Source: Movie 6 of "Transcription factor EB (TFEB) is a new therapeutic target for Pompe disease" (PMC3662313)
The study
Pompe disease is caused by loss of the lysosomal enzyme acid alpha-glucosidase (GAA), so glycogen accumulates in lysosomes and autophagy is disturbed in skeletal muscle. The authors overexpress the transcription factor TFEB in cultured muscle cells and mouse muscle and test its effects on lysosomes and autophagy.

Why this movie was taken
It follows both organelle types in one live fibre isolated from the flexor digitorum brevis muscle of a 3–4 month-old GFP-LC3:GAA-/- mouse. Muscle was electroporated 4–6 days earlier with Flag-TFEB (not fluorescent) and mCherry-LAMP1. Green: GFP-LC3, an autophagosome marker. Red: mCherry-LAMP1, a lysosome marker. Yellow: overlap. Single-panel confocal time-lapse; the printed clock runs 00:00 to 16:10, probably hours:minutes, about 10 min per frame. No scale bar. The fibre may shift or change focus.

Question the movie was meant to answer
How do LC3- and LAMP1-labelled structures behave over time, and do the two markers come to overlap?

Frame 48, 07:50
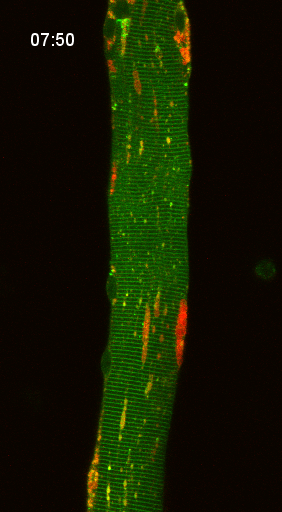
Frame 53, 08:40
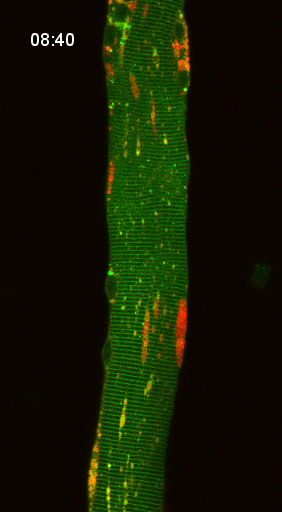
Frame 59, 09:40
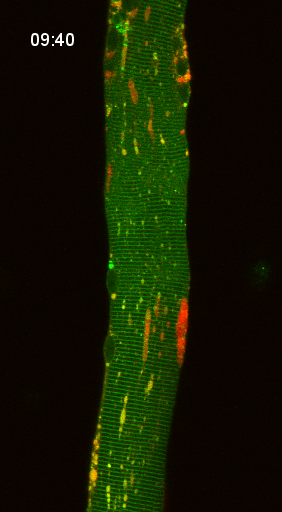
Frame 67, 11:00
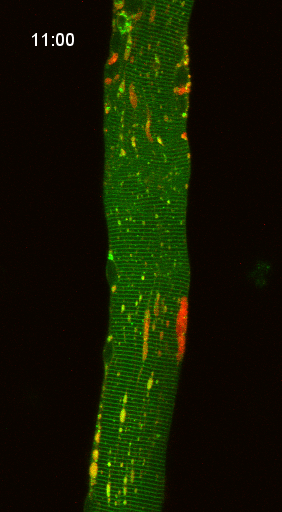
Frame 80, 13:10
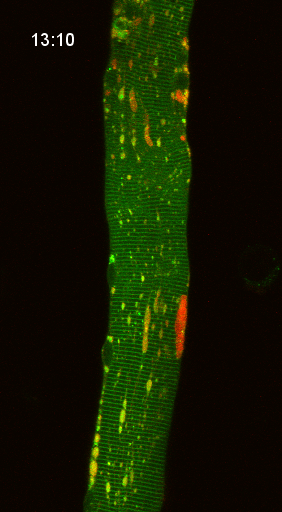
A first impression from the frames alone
A ragged trail of subsarcolemmal lysosomes becomes a row of large rounded LC3-positive beads. Seen: at 07:20-08:40 this trail is a crowded strip of small LAMP1 dots. From about 10:00-10:30 it is a row of discrete, rounded, strongly mixed bodies with gaps, larger away from mid-fibre and smaller toward the oval, and it persists to the end. The notes only said the trail thinned and fell behind. Inference: small lysosomes may have fused with one another and with autophagosomes into a few big bodies, or a tubular compartment may have pearled. The row also shows that lying under the sarcolemma does not in itself keep lysosomes LC3-poor, since the pack on the opposite edge stays LAMP1-dominated over the same hours. Maturity, glycogen load or local autophagosome supply must differ.

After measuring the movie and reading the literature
Strip of dots becomes three smoother bodies
In one muscle fibre with Pompe disease, one crowded strip of lysosomes under the cell edge turned over about four hours into three smooth, separate bodies that also gained an autophagy marker; the change is real in the images, but fusion is untested, a large body was already present, and no other movie measured showed the same thing.

What speaks against the claim comes first. Fusion needs content mixing, a z-stack or electron microscopy, and none can be run on this file. Of the tests that could be run, two went against simple fusion of small lysosomes into larger ones. The strip's LAMP1 total is not conserved, falling by about 40%, and typical body scale stays flat over frames 42-75, although the same measure separates small from large synthetic bodies. In a fixed box, much of the falling count follows shrinking area.

What is seen is one strip in one fibre. At about 07:00-08:00 it is a crowded granular band of LAMP1 vesicles under the left sarcolemma, with one dull, LC3-poor round body already among them. By 10:00-11:00 it is three separate bodies and a small tail, which last to the end. In a window that moves with the strip, LAMP1 maxima fall from 9.9 to 4.9, their density falls from 2.25 to 1.69 per 100 pixels, and fine grain falls from 0.128 to 0.073. The opposite pack shows no such fall. Fibre width and edge stay steady, and striation contrast dips only briefly, so focus alone is an unlikely explanation. I conclude that the strip consolidated in the imaged plane; packing, fusion and loss of small vesicles are not separated.

LC3 relative to LAMP1 rises from 0.68 to 1.27 in the strip and from 0.26 to 0.45 in the pack. For this pair, lying under the sarcolemma does not by itself keep lysosomes LC3-poor, and the pack lags rather than being excluded. The cause is untested. I had thought compaction came before LC3 filling; half-times for gap opening (frame 67) and LC3 gain (frame 68) coincide, so that is withdrawn.

The change does not repeat in the two movies measured. In Movie 5, without TFEB, edge maxima stay at 29-30. In Movie 7, the right edge loses few at unchanged density, and the left edge none. LC3 gain at the edge does repeat in both.

The source paper already reports the autophagy surge, fusion, and sarcolemmal rows of doubly labelled bodies; Fig 6 shows rows of large lysosomes even without autophagy. A referee had noted huge lysosomes apparently arising by fusion, and also the focus problem. Fewer, larger lysosomes by coalescence are known elsewhere. What remains new is one time course and one contrast between edges: modest interest.

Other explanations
1. Tight packing without fusion (about 35% as main cause). For: flat blob scale; grain visible through frame 56; lower end retracts and a second oval enters at about frames 65-75. Against: grain more than halves in the moving window. Unresolved at this resolution.
2. Loss of small vesicles by exit through the border, degradation or exocytosis, leaving the larger bodies (about 15% as main cause). For: LAMP1 falls about 40%; maxima per area fall less than count. Against: kymograph tracks converge rather than simply end. No extracellular material noticed.
3. Focus or rotation (about 12%). For: LAMP1 loss exceeds references; striation dip; a referee noted focus changes in Movie 6. Against: continuous tracks, steady width and edge, opposite pack constant.
4. Tubule pearling (under 5%). Against: the strip is broad and granular beforehand.
5. Bleaching mimicking LC3 gain (under 5%). Against: strip green rises in absolute terms, 98 to 173. GFP-LC3 persistence in diseased lysosomes could add to it (inference).

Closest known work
Nearest: PMC3662313 (opened; source, with review file). Same: end state, fusion assertion, and the referee's remark on huge lysosomes from fusion. Left as new: only the time course of one strip, its LAMP1 budget and its contrast with the opposite pack.
PMC8610251 (opened): PIKfyve inhibition gives fewer, larger lysosomes at unchanged total volume; ROS and photo-damage block coalescence. Differs: here LAMP1 total falls and typical size does not rise over the stated window; cells and trigger differ.
PMC7773396, PMC6697732 (abstracts only): failed autophagic lysosome reformation; kindred mechanism, untested here.
PMC5678083 (abstract only): AAV-TFEB in Pompe mice; no live imaging mentioned in the abstract.

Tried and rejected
Withdrawn: compaction before LC3 filling (half-times coincide); repeat in Movies 5 and 7 by eye (counts did not support it); the suggestion from them that TFEB is not needed for bead formation. Growth in blob scale: negative over frames 42-75 with a synthetic positive control. LAMP1 conservation: failed, confounded by border exit and single-plane imaging. Connected-component count uninformative. The first Movie 7 mask failed (zeros) and was redone with its own background. Pearling and bleaching rejected. Movies 1 and 3 not opened (five-movie limit).

